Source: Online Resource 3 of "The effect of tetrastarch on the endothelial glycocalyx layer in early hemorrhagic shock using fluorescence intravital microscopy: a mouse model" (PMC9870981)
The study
The authors withdraw blood from anaesthetised male BALB/c mice (two withdrawals of 0.75 mL), replace each with an equal volume of saline, albumin or hydroxyethyl starch (HES130) in different orders, and examine the vessel lining (glycocalyx) and leakage. Control mice have no withdrawal or infusion.

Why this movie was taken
It is one of four intravital movies (Online Resources 3-6) cited for where injected tracers lie in skin vessels, seen through a dorsal skinfold chamber. Two tracers were injected together after treatment: FITC-labelled HES130 (130 kDa) and TMR-labelled dextran (40 kDa). The movie is a single greyscale panel without labels. Its file has no descriptive caption, so the treatment group and which tracer is shown are unsure. The text gives both 30 and 60 min after tracer injection for such images. Frame interval and scale are not stated.

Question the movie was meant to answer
How is the fluorescent tracer distributed within the blood vessels and around them?

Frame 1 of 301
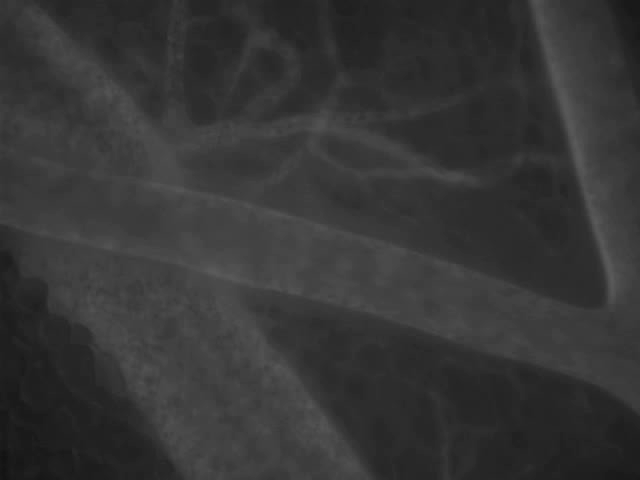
This is living skin microcirculation: arterioles deliver blood, capillaries exchange water and small solutes with the tissue, and venules collect the outflow. The endothelium and its glycocalyx, a sugar-rich coat on the luminal surface, normally hold large molecules in the plasma. The study asks whether that barrier still holds after hemorrhage and fluid replacement; this animal's treatment, and whether the tracer is HES130 or 40 kDa dextran, are unknown.

At this moment the plasma carries the tracer throughout the network, and most of it appears to remain inside the vessels, because the tissue between them stays much darker and shows no obvious cloud of leakage. Red cells exclude the tracer, so they probably produce the dark grains in the broad vessel, likely a venule, and in the fine vessels joining it. The smoother vessel crossing it, which branches at the far end, is probably an arteriole whose fast flow blurs individual cells. Its bright margins fit a cell-poor plasma layer along the wall, although tracer held in or just outside the wall could look similar. Clustered dark, rounded cells beside the venule are probably adipocytes. One still cannot establish flow, and faint tissue signal could be slight leakage or out-of-focus light.

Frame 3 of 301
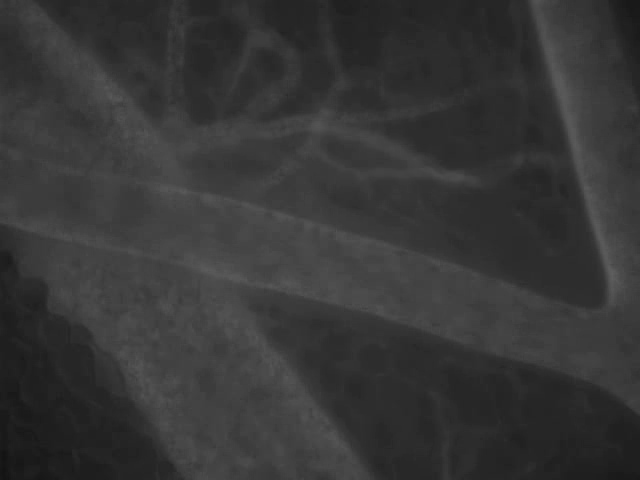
Blood is flowing through the venule, from the stretch beside the adipocytes toward the mouth of the small tributary. The mottled pattern of dark red cells and bright plasma along its margins shifts that way from one frame to the next, while its walls and the adipocytes stay in place. The grain remains clearest along the margins, where drag at the wall slows the cells; the core pattern changes too fast to follow over two steps, which fits faster, more crowded blood. The crossing vessel's lumen also shifts in texture without resolvable cells, consistent with the rapid arteriolar flow suggested earlier.

The endothelial barrier shows no visible change: vessel widths are steady, the crossing vessel keeps its bright margins, and the tissue between vessels does not brighten. Those margins persist while the blood inside changes, as either a stable cell-poor plasma layer or tracer held at the wall would. So brief an interval cannot exclude slow leakage.

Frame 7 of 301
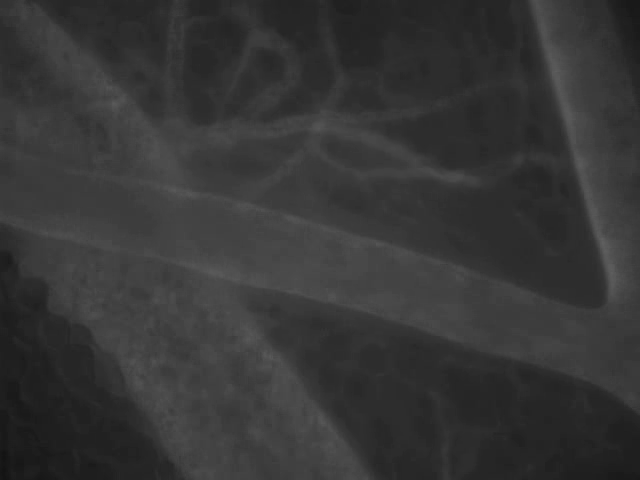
The blood keeps moving in one direction while the barrier around it holds steady. In the venule, the grain along the margins moves about a fifteenth of the vessel's width per frame toward the tributary mouth, while the core pattern is replaced almost completely at each step. Some dark patches look larger than single grains; they could be red cells grouped or overlapping in depth, but compression could also merge them.

The fine vessels carry flow too: dark gaps and bright plasma slide along the short branch away from their junction, toward the crossing vessel. The branch looks beaded at first and more continuous later, as expected if the spacing of red cells and plasma varies as they pass. Image smoothing could contribute.

The endothelium shows no sign of a new leak. Vessel widths and the crossing vessel's bright margins persist, and no cloud of tracer spreads into the tissue, so the tracer's distribution looks stable over this short interval.

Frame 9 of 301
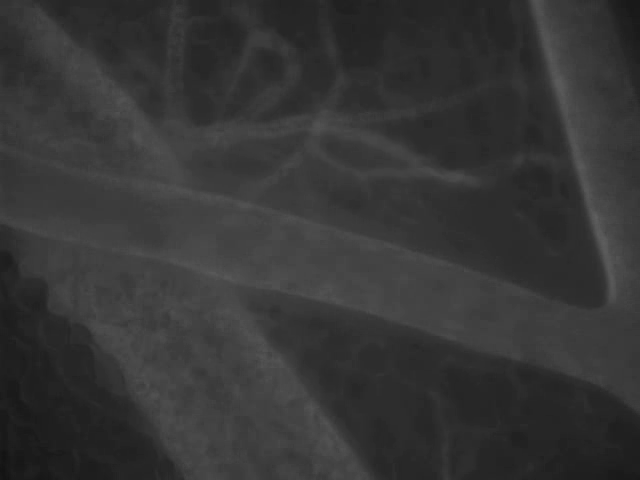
Blood continues to perfuse the network with no visible change in where the tracer is held. In the venule, the marginal grain keeps moving toward the tributary mouth. The short fine branch below the junction, which had become more continuous, looks beaded again. Its beads keep moving away from the junction, so red cells passing in varying spacing explain the return better than a lasting change in the vessel.

The crossing vessel keeps its bright margins, and brighter patches along them change between frames. Moving plasma therefore contributes to the flicker, but the steady line beneath it needs another explanation: in another recording of this same field, the crossing vessel has no such edges and is smoothly bright across. A cell-poor plasma layer should show with any plasma tracer, so the steady edge is probably tracer held at or near the arteriolar wall, although focus or blood composition could differ between recordings.

The endothelium still shows no new leak: vessel widths hold and the tissue between vessels stays dark, which says little about slower leakage.

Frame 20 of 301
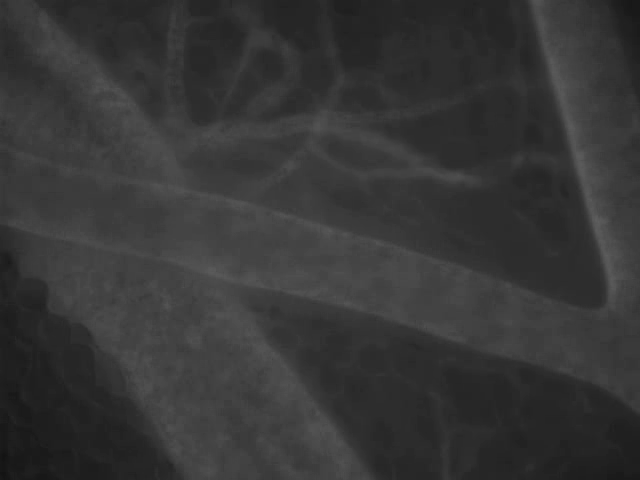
Blood keeps flowing through the network while the tracer's overall distribution holds. The venule's red-cell and plasma pattern moves on at each new image, still toward the tributary mouth; the unchanged view from frame 16 to 18 is the same video frame repeated, and not a pause in flow. Such repeats recur, so frame counts alone cannot time the blood.

In the short fine branch below the junction, the plasma signal becomes patchy, then more continuous by frame 15, and beaded again by frame 20, while its dark gaps keep travelling away from the junction. This recurrence supports red cells passing in varying spacing, with the vessel itself remaining open and similar in width.

The endothelium shows no new leak: tracer remains concentrated in the vessels, the crossing vessel keeps its bright margins, and no cloud builds beside the venule, where leakage of large molecules often begins in inflamed tissue. Slow escape over many minutes would still go unseen.

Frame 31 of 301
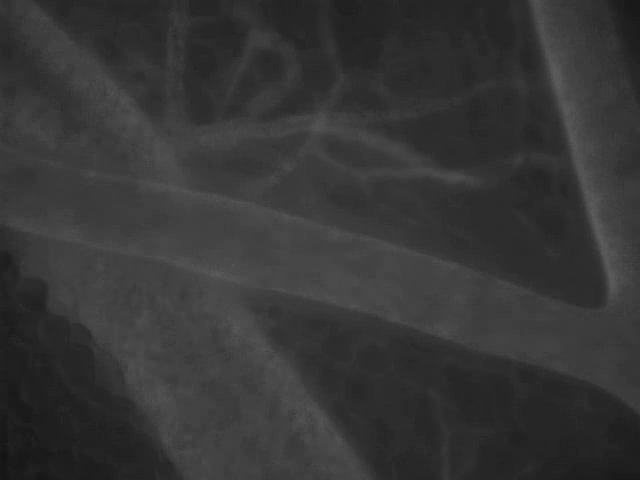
Red cells and plasma keep moving through the venule without changing where the tracer is held. The fine grain travels on, but a broader arrangement persists: the margins stay brighter than the core, most clearly along the wall facing away from the adipocytes, and within the core dark bands run lengthwise beside a brighter one. A tube evenly filled with tracer should look brightest through its deep centre, so this probably reflects layered flow, with red cells crowding some streams, where they displace labelled plasma and absorb light, and more plasma left near the wall. The crossing vessel's edges are thinner and sharper than these broad margins, which fits tracer at its wall better than the same layering.

The short fine branch is again patchy but open, consistent with intermittent red-cell passage. The endothelium shows no new leak: vessel widths hold, and the tissue beside the venule and around the fine vessels does not brighten.

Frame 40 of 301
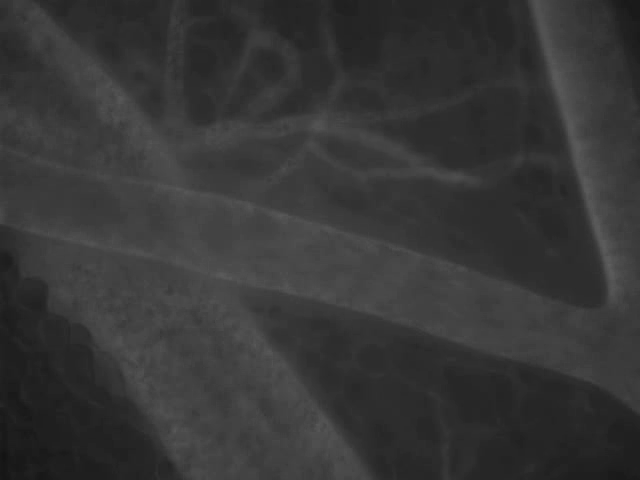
Blood keeps passing through open vessels while the tracer's distribution stays essentially unchanged. The venule's margins remain brighter than its core as the grain moves along them. The short fine branch goes from patchy to more continuous, another swing within the range already seen and probably set by how red cells are spaced.

In the crossing vessel's side branch, the plasma pattern moves away from the fork, so blood is being distributed into this branch, which supports calling the crossing vessel an arteriole. The branch's signal is uneven: the wall facing the wedge of tissue at the fork has a strong, broad bright band, and the signal falls toward the opposite side. In rat arterioles, branching can skim plasma into a daughter vessel, with fewer red cells where flow is slower (PMC5038815). Such skimming could explain this band, but uneven illumination toward the field's edge or focus could contribute.

The endothelium shows no new leak. The tissue in the wedge stays dark right beside this bright wall, so the tracer is not visibly spreading outward there. Vessel widths also hold, with no sign of constriction or dilation.

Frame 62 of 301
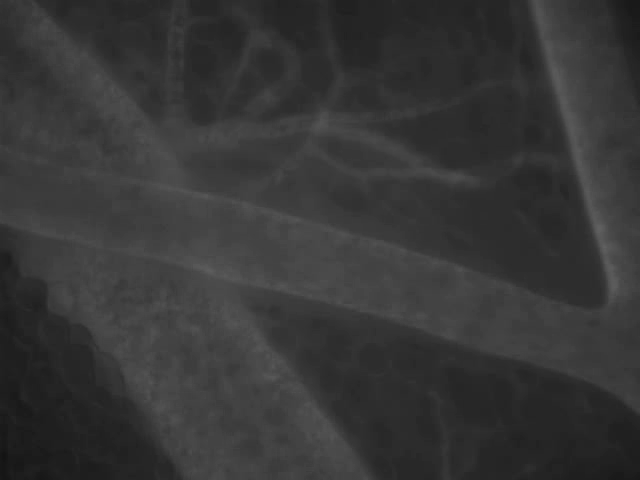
Red cells continue through the fine vessels in changing spacing, while the endothelium keeps the tracer concentrated in the network. In the narrow, straight vessel that joins the tributary close to the venule, the lumen shows a row of dark and bright spots between two brighter edges, and the spots move toward the tributary. This fits red cells travelling nearly in single file, separated by plasma gaps and sleeved by a thin plasma layer. The tributary in turn carries its pattern toward the venule, so these vessels drain into it. The short branch below the junction is beaded again and carries cells the other way, off toward the crossing vessel; both routes remain open, so the cells inside changed rather than the vessels.

The side branch's stronger plasma band stays on the wall facing the fork, while finer texture within it moves away from the fork. Moving plasma therefore forms at least part of it, although a fixed focus or lighting difference would persist too.

The wedge and the tissue beside the venule stay dark, with no new leak and no change in vessel width.

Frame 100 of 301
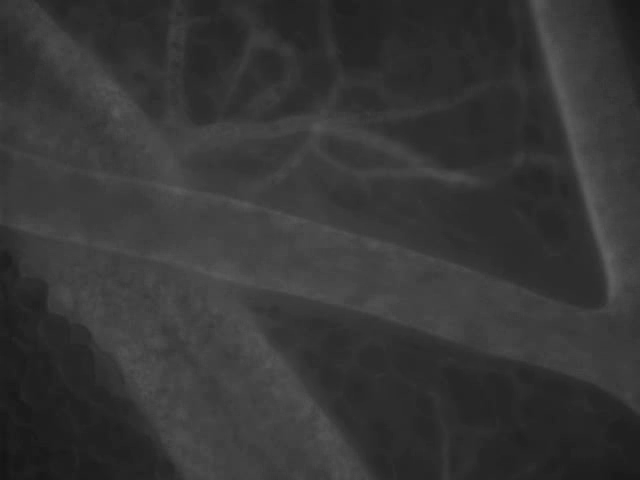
Blood keeps perfusing the open network, and the endothelium still holds the tracer mainly inside it. In the venule, a dark streak along the core just beyond the crossing vessel stands out at frame 100, while the margins stay brighter and grainy. It is not a new arrangement: it lies on one of the dark lengthwise bands that the venule keeps throughout this interval, briefly accented by passing dark patches. A steady band along the axis fits a red-cell-rich stream in layered flow, as would form where blood from different upstream vessels runs side by side without mixing; that origin is a guess, since the upstream junctions are out of view.

The short branch below the junction continues to switch between beaded and smoother as cells pass away from the junction, at a similar width, again pointing to changing red-cell spacing rather than vessel constriction. The crossing vessel carries its blood toward the fork, far faster than the side branch beyond it.

The crossing vessel's bright margins and the side branch's one-sided band persist, and the neighbouring tissue does not brighten, so no new leak is visible.

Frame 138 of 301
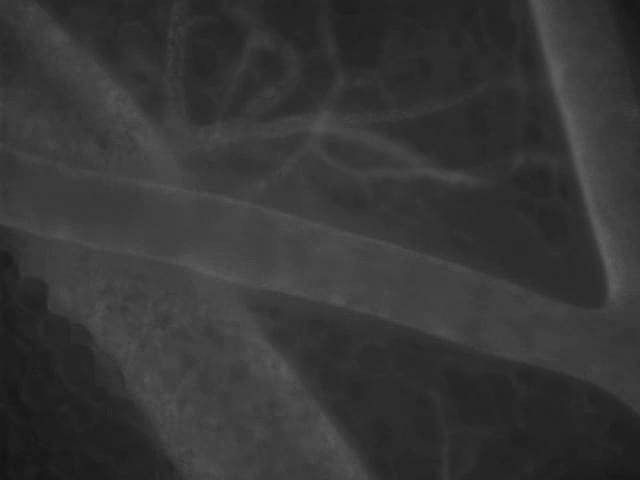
Blood flow keeps rearranging the red cells while the endothelium holds the tracer mainly in the plasma. The venule's strongest dark patches pass on, but the lengthwise dark bands in its core, including the one beneath the earlier streak, remain in place while individual grains move through them. Lasting red-cell-rich streams therefore accompany the brighter margins.

The short branch below the junction continues to vary between patchy and more continuous without a clear change in width, as expected if red-cell spacing varies in an open vessel. By contrast, the two thin vessels that enclose a lens-shaped patch of tissue beside the junction stay bright and show no moving grain. They may hold plasma with few or no red cells, or carry flow too slow or smooth to see.

In the tissue between the venule and the crossing vessel, rounded dark profiles, probably adipocytes, remain faintly outlined. Their rims could contain a little interstitial tracer or out-of-focus capillary plasma, but they do not brighten steadily, so no new leak is visible.

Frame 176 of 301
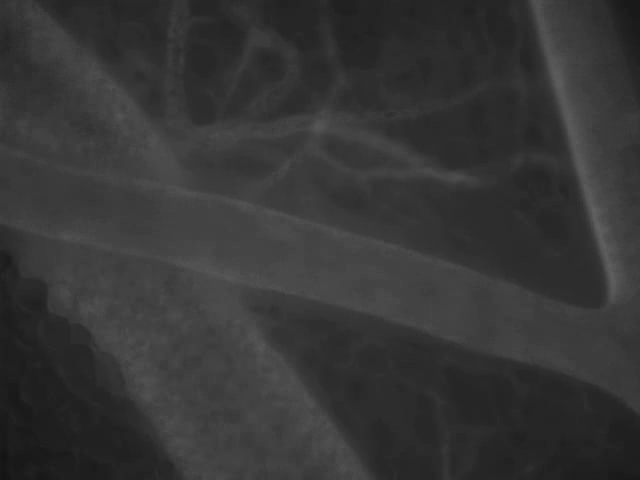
Red cells keep streaming through open vessels, and the endothelium still holds most of the tracer in the plasma. Cell passage remains clearest in the fine vessels: by frame 176 dark spots, probably red cells, show in the narrow straight vessel, moving toward the tributary, and in the long branch that reaches the junction from the side-branch side, moving toward the junction. That branch therefore feeds the junction, while the tributary and the short branch carry blood away from it. None of these vessels visibly changes width, so changing red-cell spacing remains the likeliest cause of their varying texture.

In the venule, no dark, rounded cell stays at one place along the wall while the grain moves past. Leukocytes also exclude the tracer, and in inflamed venules they can stick to the endothelium; I see no convincing sign of that, although unlabelled cells could be missed in this soft, compressed image.

The contrast between plasma and tissue shows no progressive change, so neither leakage nor loss of tracer from the blood is detectable over this interval.

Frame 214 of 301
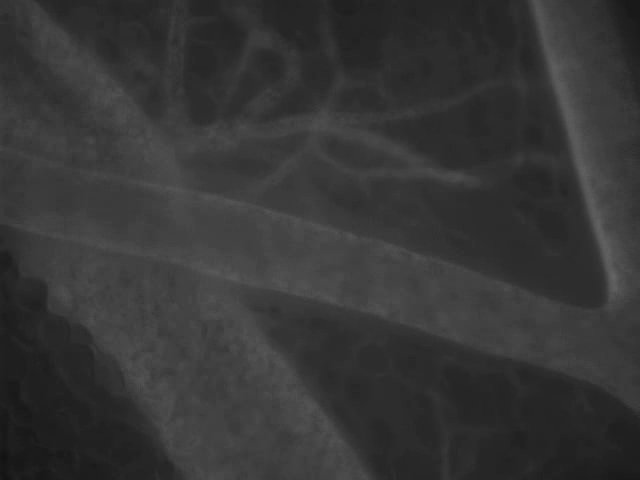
Blood keeps flowing through open vessels, and the endothelium still holds most of the tracer in the plasma. In the venule, red cells and plasma move on toward and past the tributary mouth. At frame 189 a dark spot with a brighter surround appears near the adipocyte-side wall, but it is gone by the next view. It could be a passing cell or a cluster of red cells; it gives no evidence of a leukocyte stuck to the endothelium.

The short branch below the junction goes from patchy at frame 189 to more continuous by frame 214. The tributary, in contrast, looks grainier where it meets the venule. Red-cell spacing therefore seems to vary separately in each vessel, without visible constriction.

Rounded rims, probably of adipocytes, are visible below the crossing vessel, but they are no more distinct from the tissue around them than before. They therefore give no sign of tracer entering the interstitium, and the surrounding tissue stays dark.

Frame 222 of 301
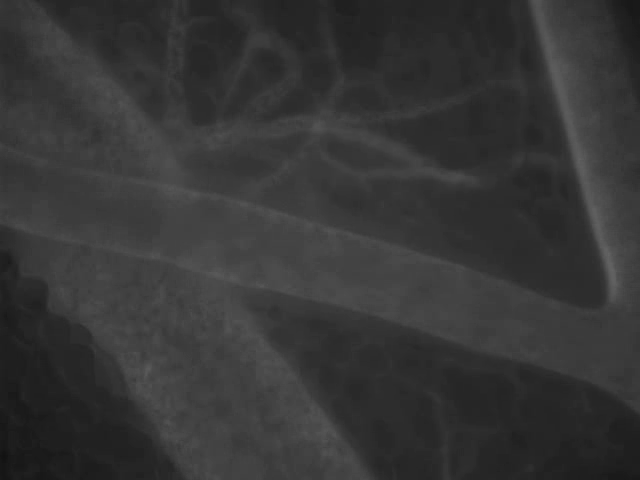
Red cells keep passing through open vessels, and the endothelium still holds most of the tracer in the plasma. In the narrow straight vessel, dark spots again stand out between two brighter edges by frame 222 as cells travel toward the tributary, so the near single-file arrangement with a thin plasma sleeve is maintained at the same width. The short branch below the junction meanwhile turns from continuous to beaded, as expected if red-cell spacing differs from vessel to vessel.

In the venule, the cell and plasma grain moves on while the margins stay brighter than the core. Small bright flecks near the adipocyte-side wall at frame 222 are probably passing plasma gaps or flicker; they do not extend beyond the wall, so they are not evidence of leakage.

The adipocyte rims below the crossing vessel do not change, and the surrounding tissue remains dark, so there is still no sign of tracer entering the interstitium.

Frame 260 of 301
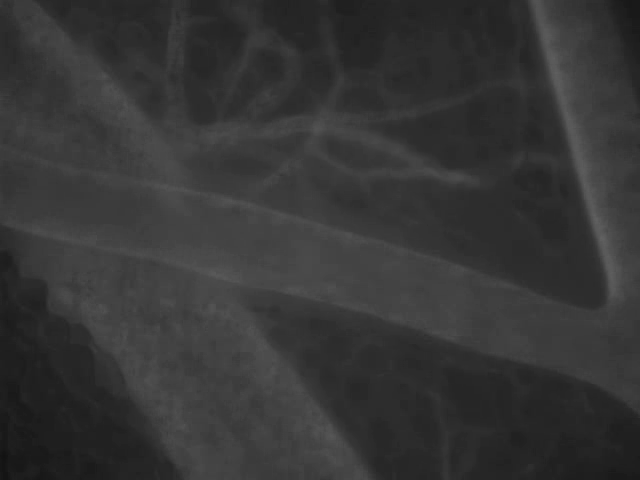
Blood keeps flowing through open vessels, and the endothelium still confines most of the tracer to the plasma. In the venule, dark grains, probably red cells or small groups of them, move along the margins toward and past the tributary mouth; how distinct they look rises and falls with video sharpness.

The venule's brighter band along the wall facing the fine vessels lies on both sides of the point where the tributary joins, and looks broader beyond it. Since the tributary flows into the venule, its blood enters along this wall and could widen the band downstream. It cannot explain the upstream part, where red cells crowding the core remain the better explanation.

The narrow straight vessel still carries spots at the same width, while the short branch below the junction becomes more continuous and then beaded again, as expected from varying red-cell spacing. The adjacent tissue stays dark, so no new leak is visible.

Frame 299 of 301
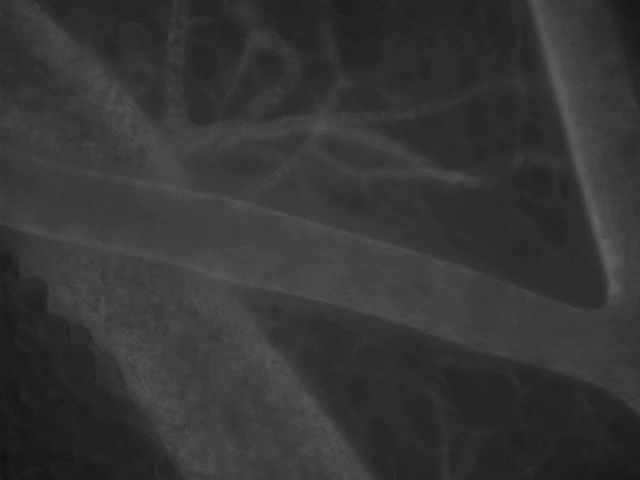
Blood is still flowing through open vessels at the end of the movie, and the endothelium still holds most of the tracer in the plasma. Single dark spots, probably red cells, again line the narrow straight vessel, and the long branch that feeds the junction has also become grainy. The short branch below the junction swings from beaded to more continuous. All three keep their width, so cell spacing remains the likeliest variable.

In the venule, red cells and plasma keep moving the same way while the margins stay brighter than the core. The crossing vessel's bright edges and the side branch's one-sided band also persist. The edges are probably tracer at or near the arteriolar wall, with moving plasma adding flicker, while texture moving along the side branch's band shows that plasma contributes there.

The tissue in the wedge, beside the venule and around the fine vessels never brightens progressively, so the movie shows a mainly intravascular tracer with no developing leak. Leakage before recording, or too slow or faint to see here, remains possible, and with tracer and treatment unknown, this cannot be credited to any fluid.

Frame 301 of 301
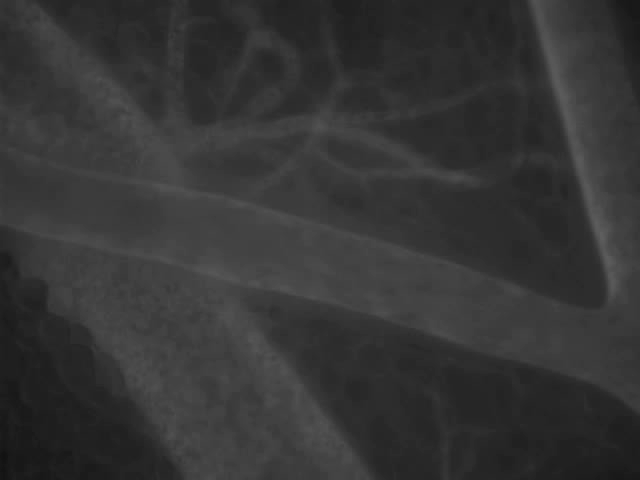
Blood and barrier show no visible change in these last frames, and most of the tracer remains in the plasma. The venule's brighter band along the wall facing away from the adipocytes keeps its usual contrast with the darker core, consistent with red cells crowding the core and leaving a plasma-rich margin. The band stops at the venule's edge and the tissue beyond stays dark, so it does not indicate leakage.

The short branch below the junction stays fairly continuous at the same width. Fine grain fades across the whole view at frame 301, so a softer compressed frame, and not a change in the blood, smooths the vessels there.

The crossing vessel keeps its bright edges, probably tracer at or near the wall. Nothing here changes the picture of a mainly intravascular tracer.

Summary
Arterioles bring blood to this skin, fine vessels exchange with the tissue, and venules drain it. Endothelium with its glycocalyx retains large molecules in plasma. The tracer marks that plasma, and red cells, which exclude it, probably make the dark grains. Flow keeps one direction throughout. The crossing vessel carries blood quickly toward its fork and the side branch carries it away more slowly, so both are probably arteriolar. The venule flows from beside the adipocytes past the tributary mouth, its marginal grain moving about a fifteenth of its width per new frame and its core faster. The narrow straight vessel and the tributary drain toward the venule. The long branch feeds the fine-vessel junction, and the short branch leads away from it, alternating between beaded and continuous (patchy at frame 20, smoother at 214) as red-cell spacing varies. No vessel visibly constricts or dilates. Real durations are unknown: the frame interval is not stated, and roughly one frame in six is a repeat, as at frames 16–18.

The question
The movie answers partly. The tracer lies mainly in the plasma of large and fine vessels, while the surrounding tissue stays much darker. Frames 1–301 show this same distribution, with no growing cloud beside the venule, in the wedge at the fork or around the fine vessels; tissue and plasma both dim by about 2%, more like bleaching or lamp drift than leakage. Adipocyte rims stay faint and steady. The crossing vessel also has thin bright edges that are absent in another recording of the same field, so they are probably tracer held at or near the arteriolar wall. In an earlier study by this method, labelled HES70 lined arterial walls in control, saline and albumin mice but not in HES130-treated mice, while 40 kDa dextran filled vessels evenly (PMC6992552). The edges therefore suggest the starch tracer, without proving it or the treatment. Earlier, slow or faint leakage cannot be excluded.

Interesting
First, the venule's plasma signal is stronger at its margins, and dark lengthwise bands persist in its core (frames 1–301, accented at 100). The same bands appear in the other recording, so they probably reflect layered red-cell streams and not a property of one tracer. I am moderately sure; labelled red cells and confocal sections would test it.

Second, the crossing vessel's thin edges and the side branch's broad band look alike but probably differ. The edges are missing in the other recording, whereas the band is present in both and its texture moves away from the fork, so plasma skimmed at the branch could form it. Focus and lighting could contribute. My confidence is moderate for the edges and low for skimming; two-channel imaging of both tracers together, with a focus series, would help.

Third, neighbouring fine vessels carry red cells independently: around frame 222 the narrow straight vessel shows dark spots while the short branch turns beaded, and the two thin vessels around a lens-shaped patch show no moving grain. Some capillaries may hold mainly plasma, so oxygen delivery may differ vessel by vessel. I am fairly sure of the differing passage, but unsure about oxygen; high-speed imaging of labelled red cells with an oxygen probe could test both.

